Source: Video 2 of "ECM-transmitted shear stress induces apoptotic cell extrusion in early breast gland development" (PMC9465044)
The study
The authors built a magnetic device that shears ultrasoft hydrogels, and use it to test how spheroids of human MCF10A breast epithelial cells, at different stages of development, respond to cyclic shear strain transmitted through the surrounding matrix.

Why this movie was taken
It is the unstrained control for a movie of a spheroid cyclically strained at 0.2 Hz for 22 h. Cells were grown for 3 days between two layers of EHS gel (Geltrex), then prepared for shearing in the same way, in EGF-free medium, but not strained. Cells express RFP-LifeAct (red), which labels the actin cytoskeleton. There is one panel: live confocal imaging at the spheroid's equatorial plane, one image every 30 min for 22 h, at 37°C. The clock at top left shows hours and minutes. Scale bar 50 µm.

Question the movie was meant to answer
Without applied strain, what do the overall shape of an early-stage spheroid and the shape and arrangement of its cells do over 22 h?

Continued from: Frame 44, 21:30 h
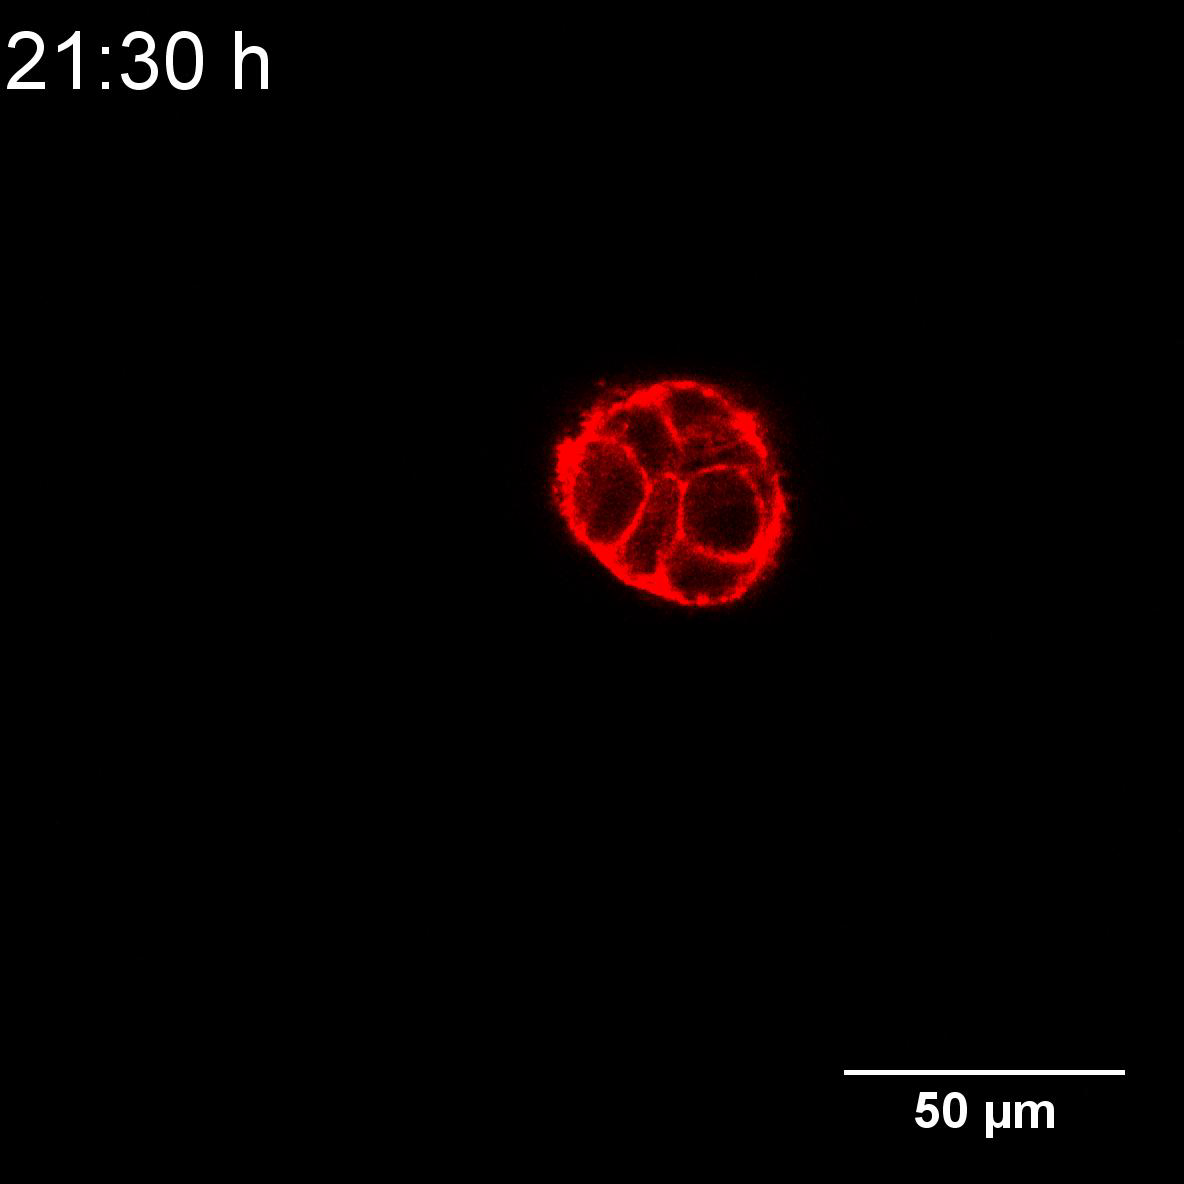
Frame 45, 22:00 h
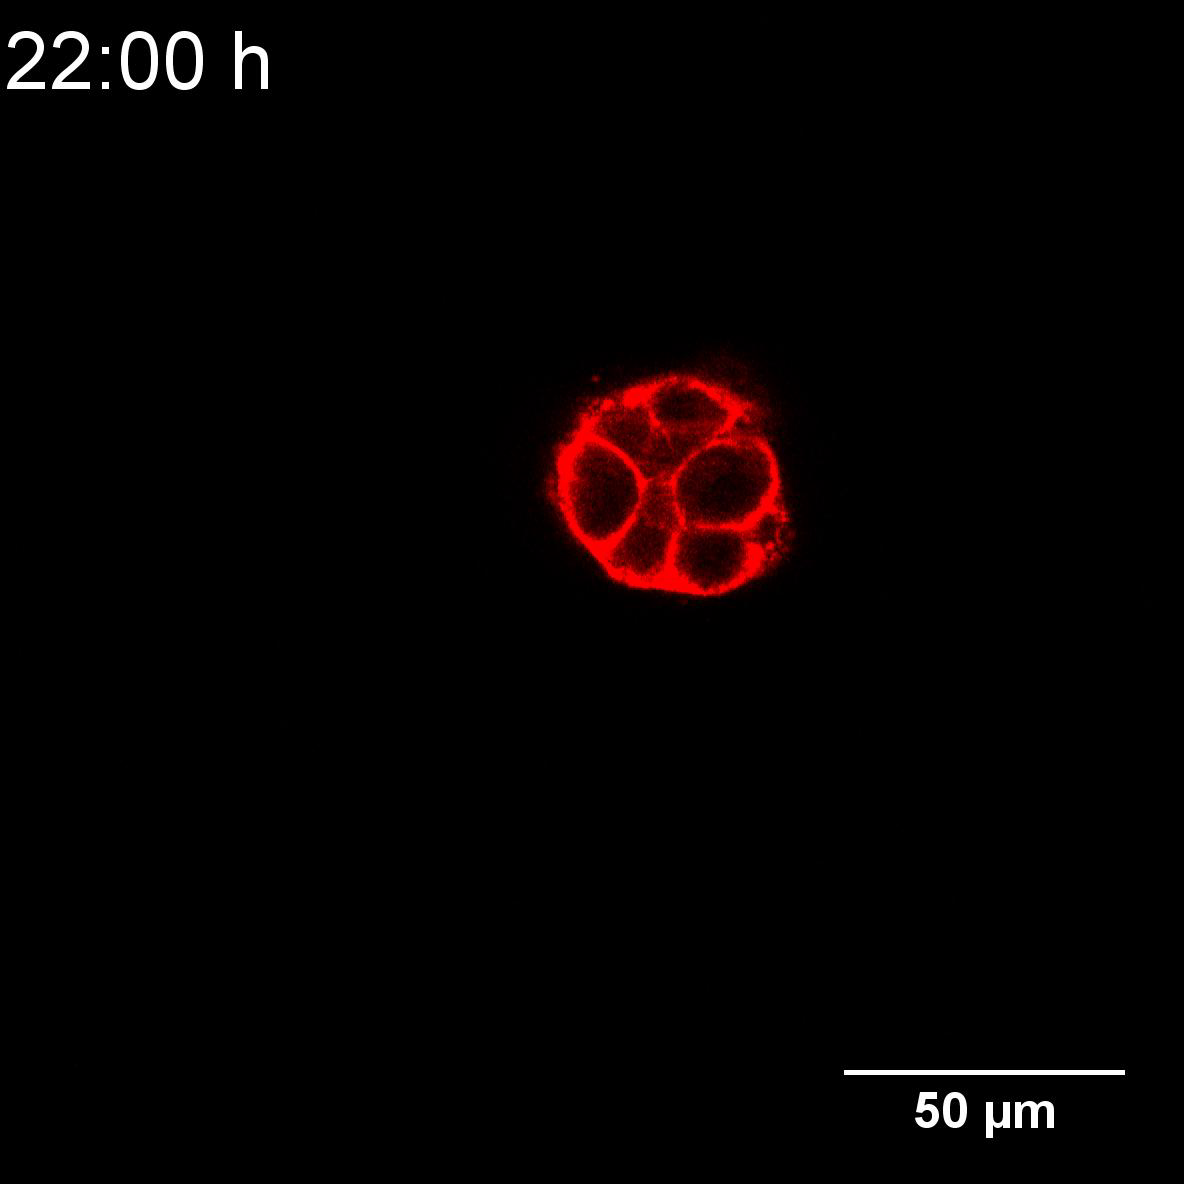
The spheroid ends the 22 h still cohesive, with its cells repacking more than turning together. The right-hand cell moves about 5 µm counterclockwise, while the left-hand cell stays almost in place, so tilted rolling or local sliding explains this step better than uniform rotation.

The right-hand cell broadens to an oval of about 18 by 15 µm and now faces the gel directly. The actin strip outside it has gone, which fits an overlapping neighbour withdrawing or rolling out of the plane. Small actin-edged rings remain below that cell, perhaps blebs or retraction remnants, but a grazed ruffled edge is possible. The lower-right cell opens into a fuller profile, and no cell shows a furrow.

F-actin forms a smooth, thick band along the base and left side, and the outline is about 44 by 40 µm. Its section is about a fifth larger than at 00:00. Growth, added cells or swelling could do this, but so could a plane nearer the widest level, since much of the gain appears across the blank time point at 14:30. Without applied strain, the cluster's shape fluctuates and rounds up again while its cells continually rearrange, with no sustained elongation, established lumen or invasion.

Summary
MCF10A cells joined by cell–cell junctions and attached to basement-membrane gel form a cohesive spheroid, whose actomyosin probably tensions the contacts and drives crawling on the matrix. LifeAct shows the actin, not the force. At 00:00 the cluster is round, about 38 µm across, with six or so cells in section. From the first half hour its contacts and cells turn counterclockwise together, by roughly 10–45° per hour where they can be followed, while new profiles enter the plane, so the axis is probably tilted. The turn falters from about 12:30. From 13:00 to 14:00 one side moves clockwise; at 14:30 there is no image, and from 15:00 different cells are in view. Counterclockwise turning resumes after 16:00. Meanwhile single cells round up, bulge into the gel and settle back (06:00–08:00, 11:00–12:00), and another rounds at 14:00. The outline reaches about 48 by 40 µm at 18:00 and 50 by 36 µm at 20:30, then relaxes to 44 by 40 µm by 22:00. F-actin at the matrix-facing cortex stays patchy and keeps redistributing. I saw no established lumen, invasion or cell loss, and no confirmed division.

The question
Without applied strain, this spheroid stays compact and begins and ends nearly round (00:00, 22:00). It passes through temporary bulges and ovals (06:00, 07:30, 18:00, 20:30) but keeps no lasting elongation. Its section ends about a fifth larger, either from growth or from a change of plane around the 14:30 gap. Its cells do not hold a fixed shape or arrangement: they appear wedge-like, oval or spherical, and the section is repeatedly repopulated (compare 04:00, 13:00 and 16:00). The movie answers the overall-shape part clearly for one spheroid. It answers the cell part only partly, because one plane every 30 min cannot separate rolling and focus change from true neighbour exchange. In the paired strained movie the cluster becomes lobed from about 06:30, and round cells protrude and then separate between about 11:30 and 14:00; nothing like that happens here. One spheroid per condition still needs replicates.

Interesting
First, rotation continues without EGF, most clearly at 00:00–04:00, 09:00–10:30, 12:00–12:30 and 16:00–18:30. Rotation of mammary acini is reported in other work (cited in PMC4686989). Crawling on laminin may need little growth-factor input, although EGF carried in the gel or remaining from culture could contribute. I am fairly sure of rotation, unsure of its drive. Nuclear tracking in 3D, with EGFR or β1-integrin inhibition, would test this.

Second, cells repeatedly become smooth spheres without a visible furrow (06:30, 14:00, 19:00). This could be mitotic rounding, including slow or stalled mitosis, or a pressure-driven shape change. Mitotic MDCK cells that cannot make room are pushed out of confinement and their daughters return (PMC4696517), which resembles the bulges here. The 19:30 pair is the best division candidate, because its neighbours hardly move and its combined section slightly exceeds the parent's. I am unsure. A histone reporter imaged every 3–5 min in 3D would decide.

Third, thick F-actin lines straightened stretches of outline (18:00, 22:00), while the cortex over the bulging cell at 06:00 and the upper cells at 14:00 is thinner. At 15:00, though, it is as thick on a rounded side as on a flattened one. Uneven cortical tension could shape the cluster; confidence is low. Myosin imaging, laser ablation and bead tracking in the gel would test it.

